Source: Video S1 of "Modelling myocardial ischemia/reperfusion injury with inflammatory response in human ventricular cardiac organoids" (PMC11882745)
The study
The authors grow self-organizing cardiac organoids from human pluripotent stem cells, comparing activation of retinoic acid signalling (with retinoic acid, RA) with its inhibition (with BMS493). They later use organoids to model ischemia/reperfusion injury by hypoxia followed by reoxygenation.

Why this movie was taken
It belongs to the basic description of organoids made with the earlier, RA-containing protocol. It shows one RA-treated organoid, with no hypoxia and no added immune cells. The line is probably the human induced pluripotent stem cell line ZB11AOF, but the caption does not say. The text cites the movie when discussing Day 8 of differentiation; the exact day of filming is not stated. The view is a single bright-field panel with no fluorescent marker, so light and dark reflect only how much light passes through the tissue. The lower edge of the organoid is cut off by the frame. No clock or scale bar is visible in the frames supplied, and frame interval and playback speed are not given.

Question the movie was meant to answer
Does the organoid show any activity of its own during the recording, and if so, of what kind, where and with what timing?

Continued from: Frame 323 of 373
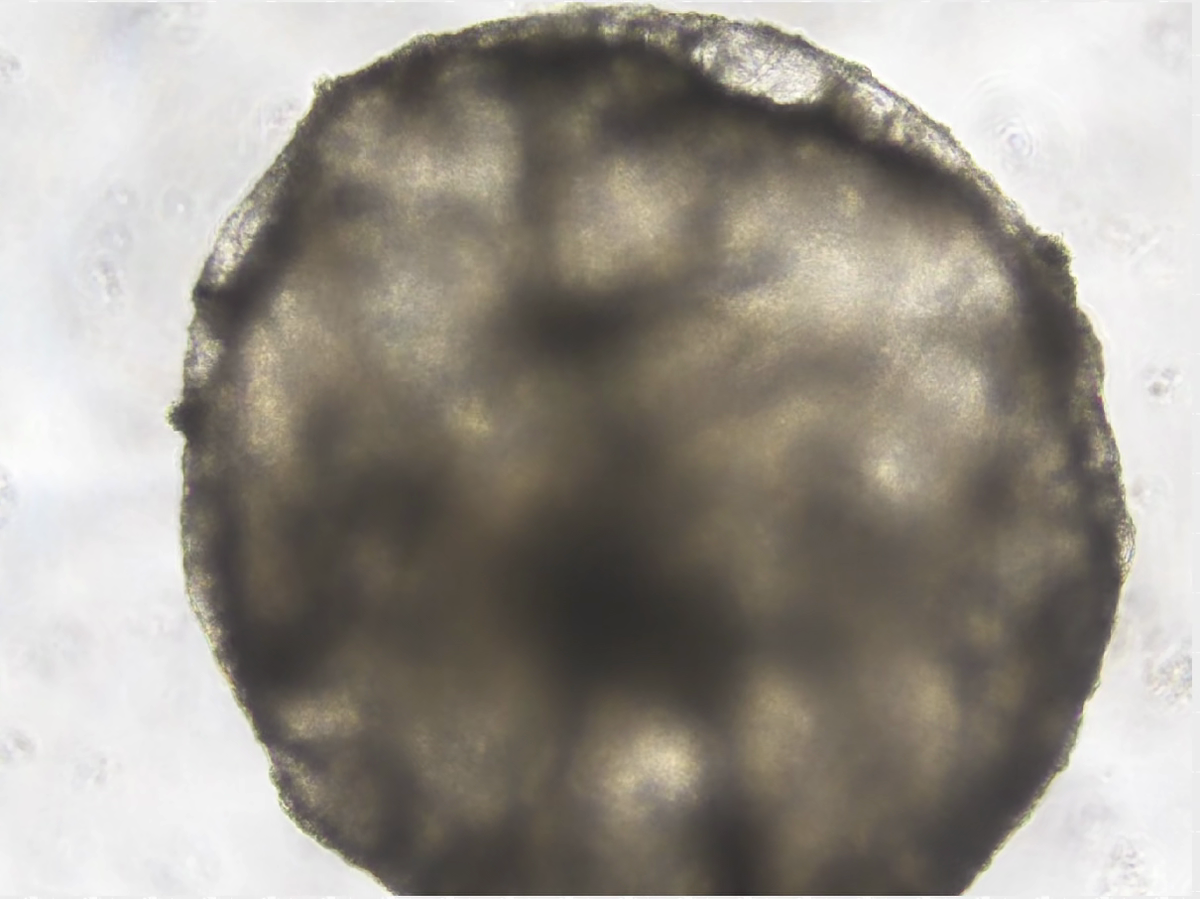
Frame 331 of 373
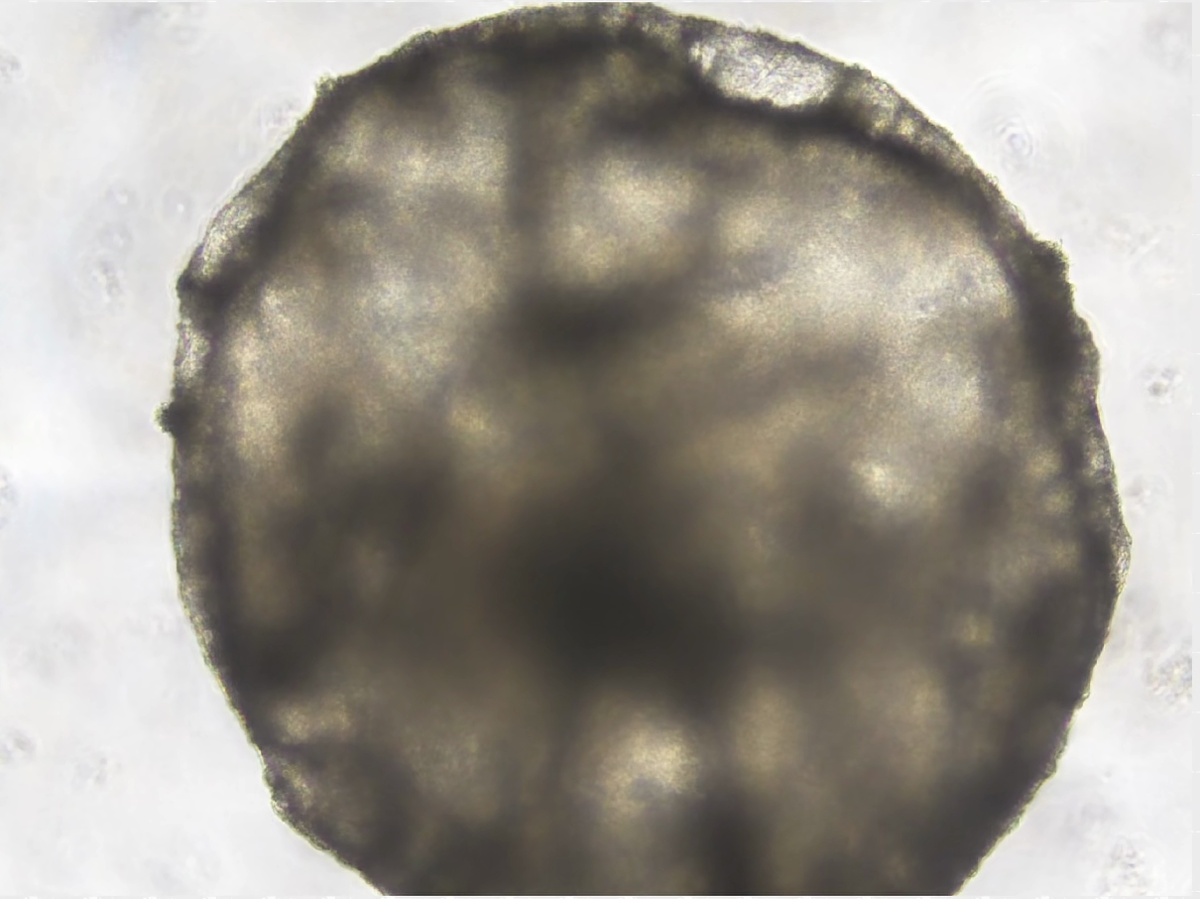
The organoid is still recovering from its third beat, mainly on the clump-bearing side. That wall moves outward at a fairly steady pace throughout the interval, so it has not yet reached the final creep. The far wall comes back inward from its overshoot by less, so the organoid widens. Crossbridge tension is probably falling as calcium is cleared, while stretched tissue and matrix recoil.

Pale patches near the clump follow the wall by a smaller amount, and the deep mass moves back the same way by little more than half as far. Tissue between them is therefore regaining length while the whole organoid also starts to settle back toward the clump side. The far wall's retreat fits the start of that settling.

The inner layer beside the pale pocket moves closer to its covering and narrows the strip further, so its recovery was incomplete at frame 323.

This matches the earlier beats at a similar delay, extending the case for reproducible relaxation. Terminal creep and a whole-organoid slide would be expected next.

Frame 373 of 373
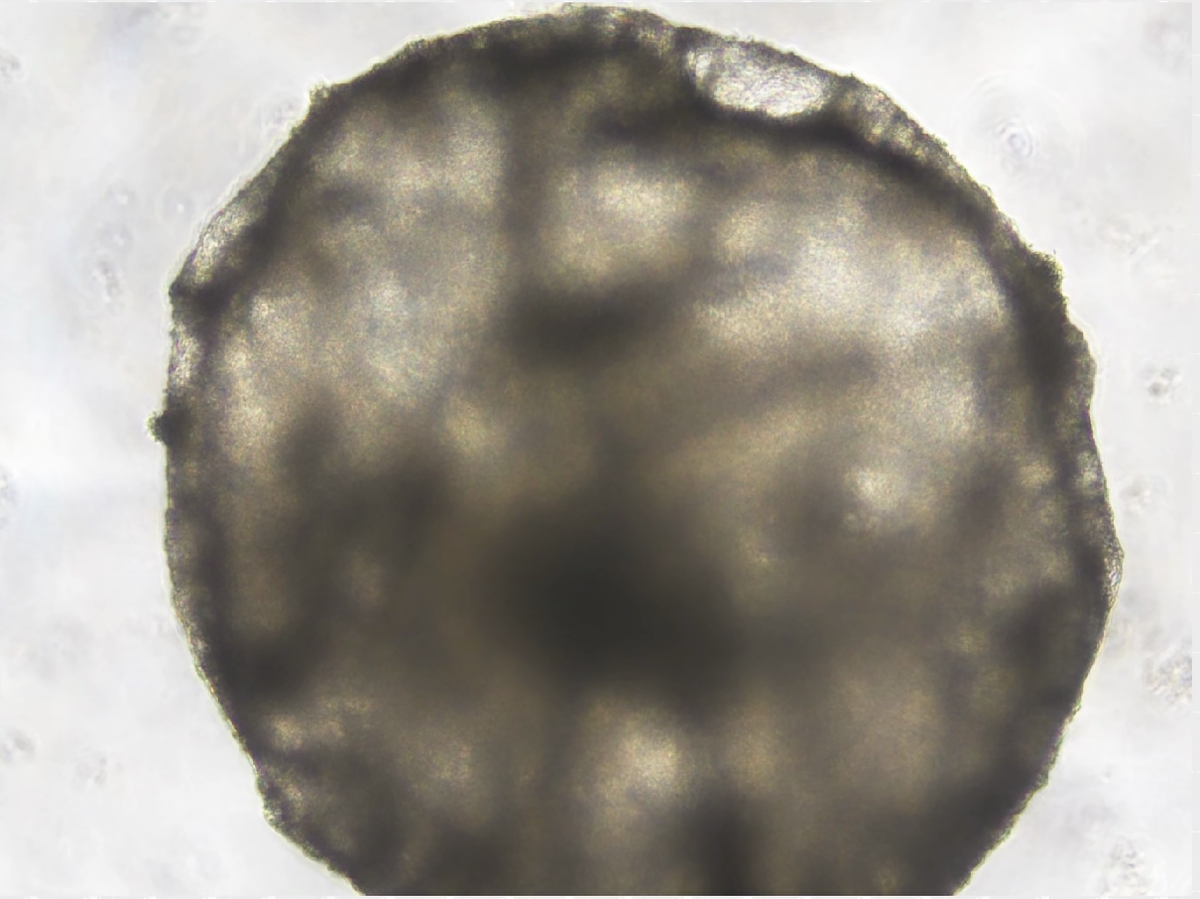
The organoid nears the end of its third recovery but has not quite settled when the recording stops. The clump-bearing wall moves outward, somewhat more in the first half, while the far wall retreats by slightly less, so a little residual widening accompanies a slide toward the clump side. The upper wall, the pale pocket and much of the interior also ease away from the upper edge, all at a gradually falling pace. At the last frame the walls still stand a few tenths of a percent of the organoid's width from rest and are still creeping back. Elastic recoil and settling of a loosely held organoid probably explain this better than new shortening, which should draw the walls together. The earlier beats passed through the same stage about 70 frames after onset and settled some 20 frames later.

No fourth beat appears, and none is due: at this rhythm its onset would fall near frame 425, after the recording ends.

The organoid therefore beats spontaneously, slowly and regularly, each time beginning with the far wall and reaching the clump side a few frames later. Coupled cardiomyocytes driven by a pacemaker are the likely cause. Bright-field cannot locate that pacemaker, fully separate conduction delay from rocking, or show atrial identity, and without a frame rate the beating rate stays unknown.

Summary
The organoid is a self-driven contractile tissue. Pacemaker-like cardiomyocytes probably drift to threshold, excite their coupled neighbours and trigger calcium-driven shortening, although the movie shows only movement. It rested from frame 1, then beat three times, with onsets at frames 59, 180 and 303.

Each beat followed the same sequence. The far wall, opposite the clump, pulled inward first, by a little under 2% of the organoid's width over about four frames, while the clump-bearing wall stayed put or bulged out very slightly. The clump-bearing wall then drew inward, by 2–3.5% of the width, as the far wall moved back out and past its resting position (frames 65–74, 186–195, 309–318). The deep mass and lower interior were carried the same way by about half as much, so the organoid was displaced as well as deformed. The upper edge dipped, then rose above its resting level. The organoid widened as the clump-bearing wall recovered (frames 80–96, 201–215, 323–331), probably through calcium clearance and elastic recoil, and then slid slowly back as a whole. The dense inner layer beside the pale pocket pulled away from its covering during each beat and then settled back. The first two beats returned almost exactly to the resting shape, near frames 150 and 270, so the deformation was reversible and left no visible damage; the third was still settling at frame 373.

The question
Yes: the organoid beats spontaneously, with no visible external stimulus. Both side walls, the upper wall and the interior move while debris outside stays still. Frames 59–65, 180–186 and 303–309 show the contractions. Onsets are 121 and 123 frames apart, so the rhythm is regular over three beats. Peak displacement comes about 14 frames after onset and settling takes roughly 90, leaving about 30 frames of true rest.

Movement starts in or near the far wall and reaches the clump side about four frames later, on every beat. That suggests where activation begins, but the lower edge is unseen and bright-field does not report excitation, so the pacemaker is not located. Without a frame rate there is no beating rate.

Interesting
1. The inner layer separates from its covering on every beat (compare frames 1, 189 and 309). A contractile layer may lie beneath a compliant, perhaps epicardial-like, covering. The separation is well supported; the identities are a guess, and tilting may contribute. Staining for troponin T, WT1 and laminin, plus live light-sheet imaging of a sarcomere reporter, would test this.

2. The far wall always leads, and the walls then move in the same direction across the field, one inward and one outward. The local first movement favours activation that starts near the far wall and spreads; the far wall's later overshoot, with the interior carried along, points to rocking or sliding of the whole organoid. The order is clear, but the electrical cause is untested. Calcium or voltage imaging before and after blebbistatin would reveal conduction delay, and embedding the organoid in soft gel would test rocking.

3. Recovery takes many more frames than the inward pull. It has a fast phase, then a long slide. Slow calcium removal, viscoelastic matrix and loose settling could each contribute. I am confident of the asymmetry, not its cause. Simultaneous calcium and motion imaging, SERCA inhibition and mechanical indentation would separate these.

